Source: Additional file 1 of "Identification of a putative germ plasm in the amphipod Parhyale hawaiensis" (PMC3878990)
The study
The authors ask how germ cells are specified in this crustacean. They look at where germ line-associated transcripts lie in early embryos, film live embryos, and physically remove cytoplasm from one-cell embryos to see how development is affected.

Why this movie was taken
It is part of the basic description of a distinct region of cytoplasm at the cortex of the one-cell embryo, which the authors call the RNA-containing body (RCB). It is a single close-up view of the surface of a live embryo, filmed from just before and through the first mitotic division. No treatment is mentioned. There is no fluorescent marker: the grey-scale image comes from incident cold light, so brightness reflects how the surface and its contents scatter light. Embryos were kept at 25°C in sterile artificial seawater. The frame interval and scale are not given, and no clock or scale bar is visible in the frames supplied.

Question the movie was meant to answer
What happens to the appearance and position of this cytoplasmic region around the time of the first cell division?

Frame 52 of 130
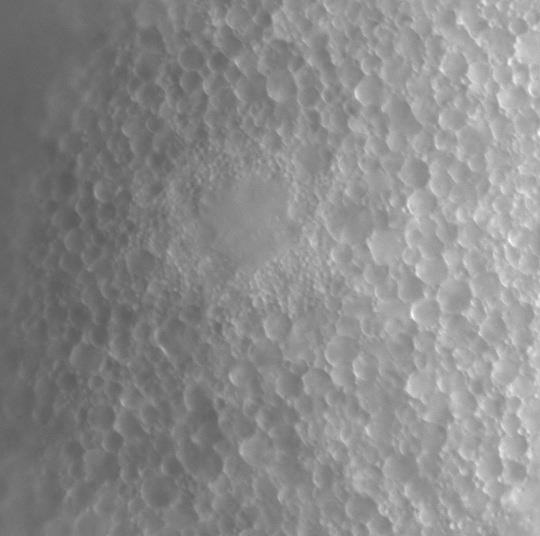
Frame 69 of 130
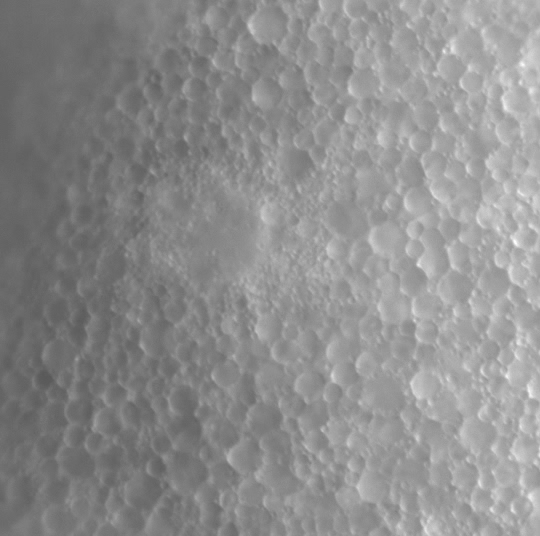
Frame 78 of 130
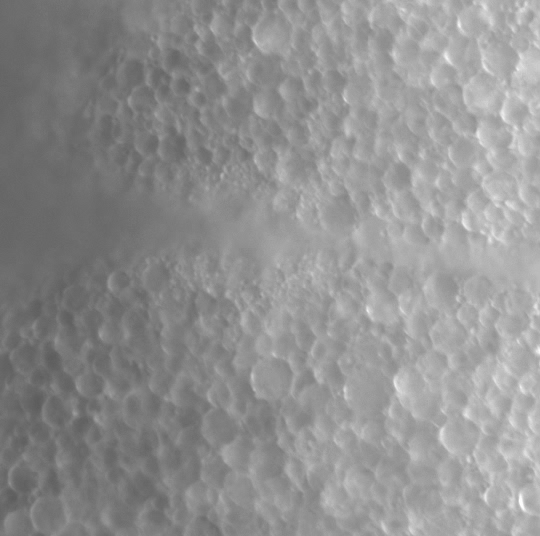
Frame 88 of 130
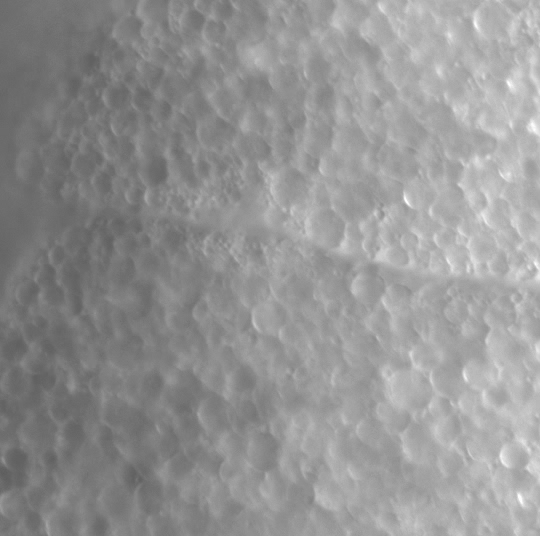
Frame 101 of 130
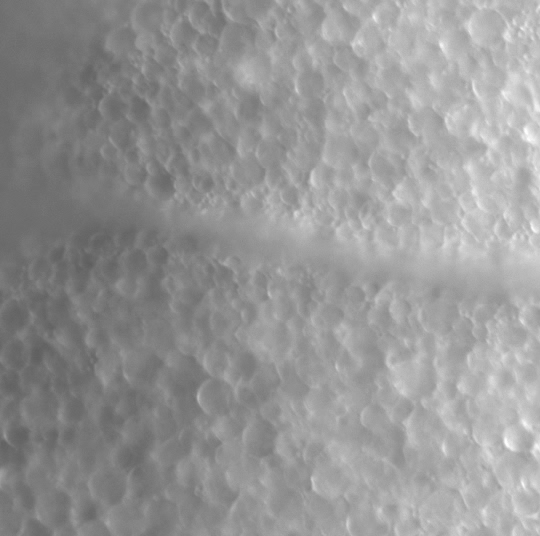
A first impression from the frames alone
The cortex switches from stretching to contracting as the RCB core shrinks and disappears, before any cleft. Yolk that had spread apart converges on the RCB from about frame 65. The smooth core loses about half its area by frame 69 and is a granular patch by frame 71, while no cleft is visible. A recording and focus jump at frame 70 hides the final loss, but the shrinkage begins before it. Established knowledge: many eggs show cortical stiffening or contraction waves linked to mitotic entry or exit. Inference: such a wave could push the RCB inward, disperse it or cover it, which would tie RCB remodelling to the cell cycle rather than to cutting by the furrow.

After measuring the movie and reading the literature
Yolk closes over germ plasm before first division
In 2 of 2 crustacean embryos filmed at this stage, yolk around the presumed germ cell-forming cytoplasm slowly spreads, then reverses and flows inward on that one spot, whose clear centre shrinks before any cleavage furrow is seen there; what drives this was not tested.

Before its first division, the Parhyale egg carries a clear patch of surface cytoplasm, ringed by small granules and rich in germ line RNAs. The first reader proposed that the surrounding cortex changes from stretching to contracting as this patch vanishes, before any cleft. The observation holds in 2 of 2 embryos, with one correction: the strong contraction is local. Its cause is untested, since neither film shows myosin, RNA, nuclei or depth.

In the main movie, yolk around the patch spreads until about frame 64; a yolk ring of 110 px radius grows 15% over ten frames. Motion reverses at frames 64-65, and the smooth core falls from about 5,400 to 2,900 px2 by frame 69. A cleft first shows at frames 75-76. A close yolk ring loses 27% of its area while six control rings change by -4% to +1.4%. The divergence map shows one strong sink, on the patch. Inflow comes from nearly all directions, though the right side is slightly outward at two steps. Blur produces no such signal. A recording break at frame 70 hides the final loss but not the earlier half.

In the second embryo, Additional file 2, the furrow forms to one side. The same sequence occurs: spreading, reversal at about frame 12, core area from 3,678 at frame 9 to 1,256 at frame 14, before that film's own jump. Rim indentation follows at about frame 23-24. The patch contracts far more than the future furrow site (-50 against -7.5, x1e-3 per frame). Cutting by the furrow is therefore not needed for core loss in this embryo.

One result speaks against full independence from cleavage. In this second embryo the contraction is stronger along one axis, within about 1-29 degrees of the furrow normal, as early furrow forces, or simply egg shape, could produce. The main movie shows no steady axis.

Local contraction and passive sinking with yolk following fit about equally well. The concave surface and cone shape in Fig. 2D suit both. A whole-surface wave is disfavoured as the driver. A widespread expansion and contraction before the second cleavage leaves a cell-cycle timer possible, but that trace is confounded by a jump and by furrowing.

The authors already state that, just before division, granules coalesce and the clear region moves below the cortex. The inflow, its focus and the earlier spread are not described there or in Figures 1-5. Contraction gathering RNA-rich cytoplasm is known in ascidians. This is a measured crustacean example of a known kind, in two embryos. Filming labelled RNA and myosin in depth, with myosin blocked or the patch removed, would separate squeezing shut from pulling in.

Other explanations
1. Refocus or recording-break artefact. For: jumps coincide with the last core loss in both films. Against: in movie 1 about half and in movie 2 about two thirds of the core area is lost before the jump; blur gives zero divergence; control rings hold. 0.05 for the earlier shrinkage.
2. Early furrow-related gathering. For: the movie 1 furrow later passes through the RCB; in movie 2 the contraction axis lies within 1-29 degrees of the furrow normal, and the RCB site contracts again (-29e-3) as the rim indents at frames 22-26. Against: at 12-14 the future furrow site contracts far less than the RCB (-7.5 against -50e-3); in movie 1 the axis wanders (119, 73, 31, 144, 147 degrees) and the contraction has two negative principal values. 0.2.
3. RCB sinks or is pulled in and yolk follows passively. For: the authors describe sinking; Fig. 2D is concave. Against: nothing here separates it from contraction. 0.4.
4. Global cell-cycle wave (the first reader's idea). For: in movie 2 expansion at 96-99 then contraction at 101-108 before the second cleavage, in the patch, distant yolk and the other blastomere; weak first-cycle far-field contraction exists. Against: first-cycle event is focal; no travelling front seen; the second-cycle trace includes a jump at 104 and furrow onset. As driver 0.15; as timer, cannot tell.
5. Bulging or flattening seen in projection. For: the curved edge distorts movie 2 maps, and movie 2's axis may also follow the egg's long axis. Against: minimum falls on the RCB in both embryos. 0.05.

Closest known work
Nearest for the event itself: PMC3878990 (source; opened), granule coalescence and sinking before cytokinesis. Left as new: the measured inflow of surrounding yolk, its focus on the RCB, the preceding spread, and core loss in an embryo whose furrow misses the RCB.
Nearest for the mechanism: PMC10866705 (opened in part), ascidian cortical actomyosin flow to a vegetal contraction pole where maternal mRNAs accumulate. Same: vegetal convergence at an RNA-rich site. Differs: follows fertilisation, forms a protrusion, and its force is demonstrated.
PMC5636809 (opened in part): starfish oocyte surface contraction waves, a travelling myosin II band timed by cdk1 and RhoA. Differs: travelling and meiotic; ours is a stationary sink.
PMC3572164 (opened in part): Parhyale maternal RNAs; no cortical flow in the passages read; states that localised RNAs were not observed at one cell.
PMC3630083 (abstract only): zebrafish germ plasm segregation through microtubule-microfilament interactions.
Xenopus contraction-wave work by Quaas and Wylie was seen only in a reference list and may be the closest precedent.

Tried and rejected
The smoothness threshold for core area fails once the out-of-focus furrow enters (about 10,000 px2 at frames 77-79); those values were dropped. Deformation across 69-70 (about -40e-3 even far away) was not counted because of the recording break. Local divergence at movie 2 frames 14-15 is noisy near the core, so earlier frames were used. Movie 2 ring tracking near the core matched only 62-77% of points at R=45-65. Isotropy as an argument against the furrow was tested and failed in movie 2, so it was withdrawn there. A repeat before the second cleavage was sought: contraction occurs but is not focal and is confounded, so it is not counted. Frame interval is not given, so no real speeds or minutes are claimed. Searches found no crustacean report of pre-cleavage convergence beyond the source.

